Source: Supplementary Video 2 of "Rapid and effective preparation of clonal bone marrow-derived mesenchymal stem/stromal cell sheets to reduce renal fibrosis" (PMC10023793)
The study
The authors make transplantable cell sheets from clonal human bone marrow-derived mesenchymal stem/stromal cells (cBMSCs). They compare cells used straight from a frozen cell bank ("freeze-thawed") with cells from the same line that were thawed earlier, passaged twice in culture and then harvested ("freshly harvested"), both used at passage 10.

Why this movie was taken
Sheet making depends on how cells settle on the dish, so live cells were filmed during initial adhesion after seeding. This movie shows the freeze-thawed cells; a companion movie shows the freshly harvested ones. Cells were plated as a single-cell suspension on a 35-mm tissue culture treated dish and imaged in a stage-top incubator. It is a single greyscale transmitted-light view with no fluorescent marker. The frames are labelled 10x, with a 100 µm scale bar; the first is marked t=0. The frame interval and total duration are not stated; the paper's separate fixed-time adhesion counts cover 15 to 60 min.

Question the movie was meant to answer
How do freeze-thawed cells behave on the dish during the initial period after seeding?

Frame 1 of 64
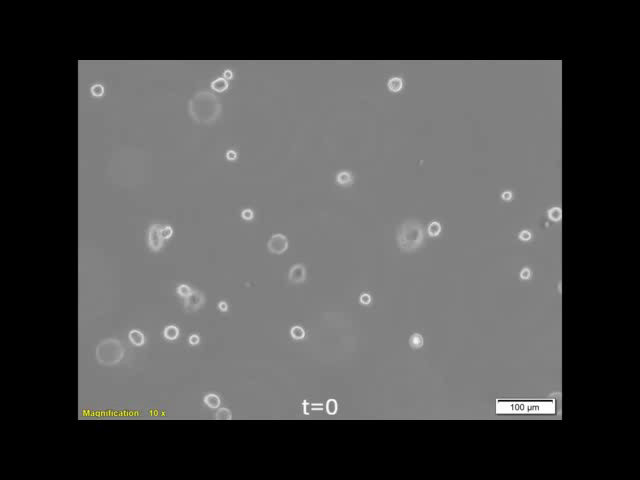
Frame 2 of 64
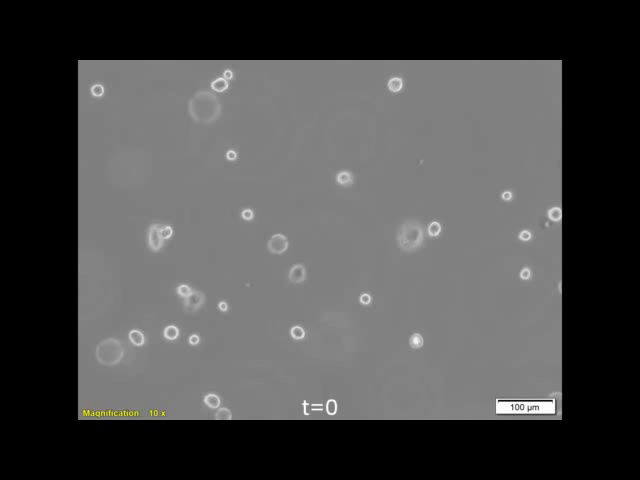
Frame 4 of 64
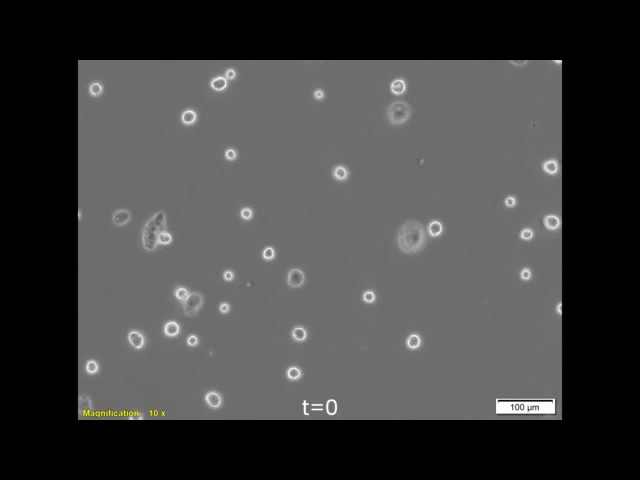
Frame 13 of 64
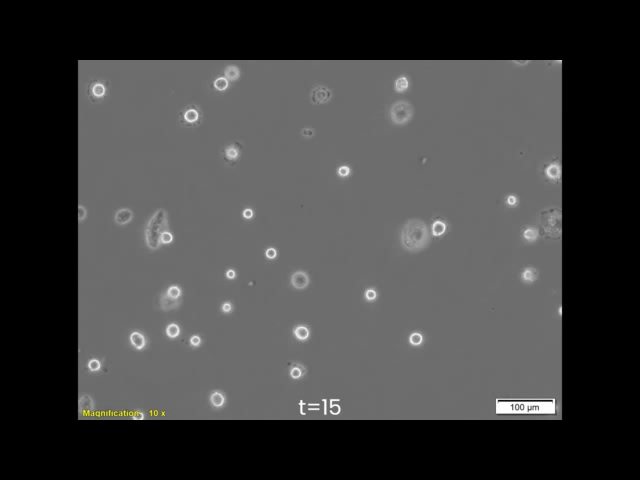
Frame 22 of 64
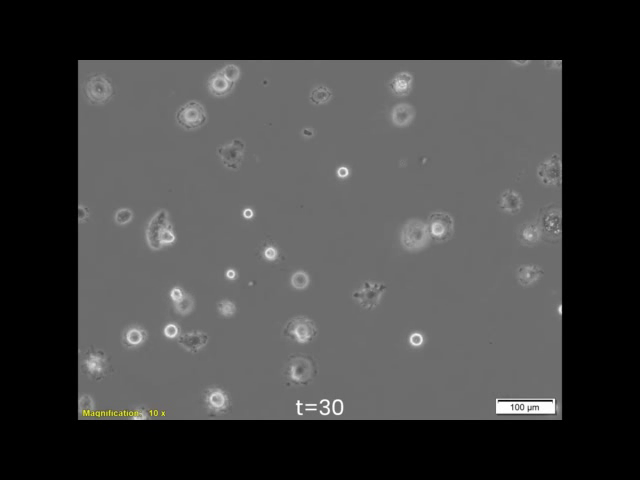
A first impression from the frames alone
Order of landing does not set order of spreading, and may even be inverted. Seen: several cells that were absent or only blurred rings in the opening picture are among the first to spread. They include the small cell near the upper edge (flat by t=10), the cell under the upper-left ring, the new cell at the upper right edge, and the new cells near the lower-left edge and lower centre. Several cells already sharp at the start spread late or never: the one touching the tapered cell (about t=60), the one above the central spread cell (about t=70), the one above the centre (about t=80) and the isolated round cell at lower right. Two late landers near the centre also waited, so the trend is not strict. Established: contact time normally drives integrin engagement. Inference: lag here is probably an internal property (recovery state, cortical tension, surface integrin) rather than time on the plastic. Early-settled cells might even be denser, shrunken, slower cells. Numbers are small and matching across the jump between the first two pictures is uncertain.

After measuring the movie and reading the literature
Landing a few minutes later doesn't predict spreading
In one field of thawed cells, 7 cells that settled up to about five minutes later than 20 neighbours flattened over an overlapping range of times, but the gap is too short and the cells too few to say that settling order does not matter or is reversed.

First, what could not be tested: there are no pictures before t=0, no focal stacks, one field per condition, and no measure of integrin, tension or recovery state. The cause the reader proposes is therefore untested.

When rounded cells are seeded they fall to the plastic, grip it and flatten. The reader saw some late arrivals flatten early while some settled cells waited, and suggested that landing order is irrelevant or inverted.

The movie contains 22 real pictures about 5 min apart. The opening one differs in brightness and focus, but 22 of 22 sharp cells in it pair with cells in the second within 8.3 pixels, and seven cells are new. This corrects one example: the right-edge cell flat at t=10 had already settled; the newcomer beside it flattened at about 30 min. The small upper-edge newcomer, flat at 10 min, is genuine.

Across all scored cells, 20 early landers began flattening at a median of 35 min and seven late landers at 30 min (p=0.38); an automatic measure agrees. By 30 min, 5 of 7 late and 9 of 20 early cells had begun, and the late cell came first in 76 of 140 pairs against 44. This leans the reader's way but is not significant. In freshly harvested cells the counts are 2 of 7 and 6 of 20, the medians 50 and 45 min (p=0.84), and the direction depends on uncertain matches. Early landers do not look smaller. Inversion is unsupported.

That contact time does not matter is untestable here. All seven late cells arrived within one 5-min interval, while onsets run from 10 to beyond 105 min, with a standard deviation of 16 min; about 158 cells per group would be needed. Combining both movies, the data fit no delay and a full 5-min delay alike. Sharp cells were not necessarily attached: 5 of 22 moved 7-14 µm before the second picture. Drifting cells spread later in the companion (rho=0.49, p=0.04, uncorrected) but not significantly here.

What remains is that cells of one clone begin spreading at very different times. Supplementary Fig. S2 plots this as a gradual rise in percent adhered; Figs 2-4 add nothing on landing order. PMC6310885 already scores attachment and spreading onset per cell and calls spreading asynchronous. Microspike variation among thawed cells (PMC9743635) is one conceivable internal cause. Verdict: overlap seen, inversion unsupported, cause undetermined, phenomenon known.

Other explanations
1. True inversion, late landers faster (about 5%). For: 5 of 7 late vs 9 of 20 early by 30 min, late first in 76 of 140 pairs. Against: p=0.38; companion 2 of 7 vs 6 of 20, late first in 55 of 140 pairs and early first in 63; one lead example mismatched.
2. Early settlers are smaller, slower cells (about 3%). Against: no halo or area difference in either movie (p=1.0 both). Density is not measurable here.
3. Landing order does delay onset by about the landing gap, hidden by noise (not excluded, about 30%; can coexist with the best reading). For: compatible, p=0.16. Against: no positive evidence.
4. Loose tethering, so drifting cells spread late. For: companion rho=0.49, p=0.04, n=18. Against: main movie rho=0.22, p=0.32, n=23; an ordinary 30-min spreader jitters as much (1.8 px) as a cell that never spread; post hoc, uncorrected.
5. Mismatch across the jump. Explains one example (right edge), not the overall result: 22 of 22 matched within 8.3 px.

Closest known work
PMC6310885 (passages opened), Dynamic microtubules drive fibroblast spreading. Same: attachment and spreading onset scored per cell; a round pre-spreading phase (P0); spreading called asynchronous across the population, so cells are virtually synchronised. Lag depends on coating (7.2±3.5 min on glass, 2.2±1.5 on fibronectin) and is greatly prolonged by depolymerising microtubules. Differs: Vero, MEF, 3T3 and cancer cells, much shorter lags in untreated Vero cells; the passages read do not relate landing order to onset.
PMC9743635 (passages opened): thawed synovial MSCs adhere better than cultured ones at once but not after 10 min; 53% vs 28% carry microspikes. Tissue substrate, no landing order.
PMC2581916 and PMC7734731: abstract openings only, not opened.
What is left as new: only the null comparison of landing group with onset in thawed cBMSCs, which is underpowered.

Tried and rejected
Inversion: unsupported. Size or halo as predictor of landing group or onset: nothing significant. Displacement over the first interval vs onset among early landers: rho=0.09, p=0.70. Early motion vs onset: companion only. Splice artefact: brightness and focus change in both movies, but cells still match in the main one. Companion segmentation first failed on the border and was redone. A size test failed on a key error and was rerun. Alternative landing assignments in the companion change the medians but not the conclusion.

